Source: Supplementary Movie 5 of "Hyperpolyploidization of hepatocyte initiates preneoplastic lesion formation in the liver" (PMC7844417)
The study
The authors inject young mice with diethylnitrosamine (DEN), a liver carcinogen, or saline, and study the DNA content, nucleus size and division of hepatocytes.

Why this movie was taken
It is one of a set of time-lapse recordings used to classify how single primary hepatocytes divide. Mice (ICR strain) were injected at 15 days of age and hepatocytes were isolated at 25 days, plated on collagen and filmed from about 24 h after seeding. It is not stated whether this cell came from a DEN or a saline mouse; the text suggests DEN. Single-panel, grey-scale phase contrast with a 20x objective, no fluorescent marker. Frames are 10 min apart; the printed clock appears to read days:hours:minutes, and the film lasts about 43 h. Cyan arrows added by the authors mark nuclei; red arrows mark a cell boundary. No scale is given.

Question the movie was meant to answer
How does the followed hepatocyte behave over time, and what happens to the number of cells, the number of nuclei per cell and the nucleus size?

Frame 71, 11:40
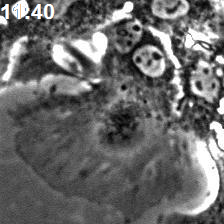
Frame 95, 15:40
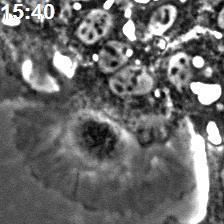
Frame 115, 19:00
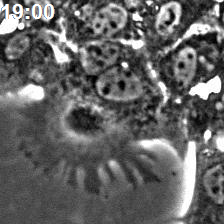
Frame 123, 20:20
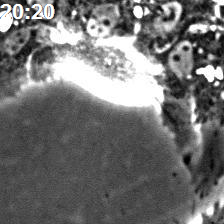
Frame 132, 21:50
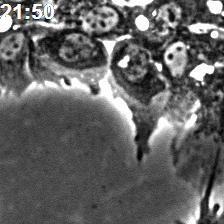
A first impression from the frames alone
Dark granules condense into a haloed disc away from the nuclei and persist until mitosis. Seen: scattered granules (11:00) gather into a sharp round patch (11:40). It gains a bright halo, moves closer to the nuclei, and shows a paler or bright centre at times (18:30, 19:40) before the cell rounds. No such disc was present before the first division, although the cell already had a broad lamella. Inference: organelles may be gathering around clustered centrosomes after cytokinesis failure, so that the microtubule centre sits apart from the nuclear pair. A thick cytoplasmic dome, a perinuclear-type bile-vesicle or lysosome cluster, or a vacuole under granules are alternatives. The notes explain its substance only loosely.

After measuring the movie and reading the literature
Granular disc forms beside nuclei before liver-cell division
In one of five filmed liver cells, dark granules gathered into a round, haloed disc about the size of a nucleus, beside the cell's two nuclei, and stayed for about eight hours until the next division; its brightness changes suggest a thick mound of cytoplasm, but what it is made of and whether the earlier failed division caused it are untested.

No test of height, content or centrosome position can be run on this film, and the comparison between failed and completed divisions is too small to decide a cause. What follows is one cell of five.

The followed hepatocyte starts with two nuclei and no disc. It divides, fails to separate, and respreads as one binucleate cell with a wide thin lamella. About five hours after that division, granules scattered in the lamella gather into a round patch beside the nuclei. A disc-minus-ring measure finds at most 37 grey levels in the search window before assembly and 50-101 at the disc through frames 71-118. It lasts about eight hours, so the observation stands. Its approach to the nuclei is a net change with reversals.

The centre brightens at frames 103 and 112, darkens between, then climbs to a saturated refractile sphere at 121. The halo brightens with it (detrended rho 0.70). Neighbours do not change sharpness at frame 103, but over the whole stretch their sharpness declines as the centre brightens (rho -0.46), so slow focus drift may add to it. Nuclei are visible at 121 and gone at 122; the whole cell is refractile at 123. A thickening object in positive phase contrast goes dark, then bright, from its centre. The simplest reading is a mound of granule-rich cytoplasm that becomes refractile as the cell rounds. A lumen within it fits the abrupt last step better and remains possible.

Centrosomes could lie beneath, but none is visible. The link to failed cytokinesis is weak: the disc comes hours later, none follows the two failures in Movie 4, and the cell was binucleate at the start without one. A smaller dark spot appears by eye in a daughter after the division called complete, though tracking it failed. These negatives are themselves weak, because Movie 4 is crowded, Movies 1 and 2 are short, and the failure in Movie 3 was not timed.

The text passages, Fig. 1, peer review and supplement text do not mention the structure; Figs 2-8 and the supplementary figure pages were not viewed. The nearest opened paper counts centrosomes in binucleate mouse hepatocytes and finds extra ones nucleating separately; another describes late cytokinetic regression. Neither shows a nucleus-sized granular disc lasting hours. Organelle-rich cell centres are ordinary biology, so this is an unusual-looking single case of a known kind. The decisive test is a z-stack with microtubule, centrosome and organelle dyes in spread cells that did and did not fail division.

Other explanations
1) Organelles focused at clustered centrosomes after failed cytokinesis (first reader). Needed tests: centrosome/microtubule label, and failed versus non-failed cells in matched free lamellae; neither can be run here. About 20% that a microtubule centre lies under the disc (compatible with the mound); under 10% that the failed division is the cause. For: compact aggregate, radial lamella striations. Against: appears about 5 h after the failure; seen in 1 of the failed cells filmed (Movies 2-5) and not after either failure in Movie 4, though that cell is crowded; binucleate at frames 1-30 without a disc; a weaker spot follows a division scored complete. 2) Vacuole or canaliculus-like lumen in or under the granules, about 20%. For: abrupt sharp-edged sphere at 121-122; bright lumen-like bodies elsewhere; one grows in a daughter from frames 129-140. Against: centre is granular and dark for 5 h and the pale centre reverts twice; the sphere cannot be traced through saturation. 3) Another cell or debris on top, about 10%. For: nucleus-sized, mobile, ends as a refractile ball. Against: assembles from scattered granules; no separate cell seen afterwards. 4) Focus or display artefact for the disc itself, under 5%; for part of the centre brightening it is not excluded.

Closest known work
Nearest opened: PMC3192148, centrosome number in mouse hepatocytes, including binucleate ones: centrosomes can sit asymmetrically, and three in a binucleate cell nucleate microtubules separately without functional clustering. Same: mouse binucleate hepatocytes of similar age. Differs: fixed cells, no organelle disc. PMC11090133 (opened): human hepatocyte organoids become binucleate by late cytokinetic regression; no granular aggregate in the passages read. Abstracts only: PMC7262599 (late G2/prophase centrosome positioning), PMC13337110 (ER gathering round centrosomes at mitotic entry), PMC5740157 (time-lapse of hepatocyte polyploidization; not checked for a disc). Left as new: only the description, in one cell, of a nucleus-sized granular disc lasting about 8 h and becoming refractile at mitotic entry.

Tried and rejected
Abrupt refocus as cause of the pale centre at frame 103: rejected; slow drift not excluded (centre versus neighbour sharpness rho -0.46, p 0.011). Spliced or repeated frames: none. Regular pulsation: centre brightness autocorrelates at lag 8 (0.84) over 26 frames, three peaks, but the longer contrast series does not beat AR(1) surrogates (p=0.155), so not claimed. Steady shrinkage of the edge: not supported. Disc contrast falls to 49 at frame 120 as the centre inverts, so the dark-disc measure fails at the end. Dark lamella patches in neighbours in Movie 2 (frames 3-9) and Movie 3 (frames 78-96): smooth, at the lamella edge or a new protrusion, no full halo, not counted. Second spot in the daughter: detector jumped between targets, so it rests on view only. Tracing the refractile sphere through mitosis: impossible under saturation.

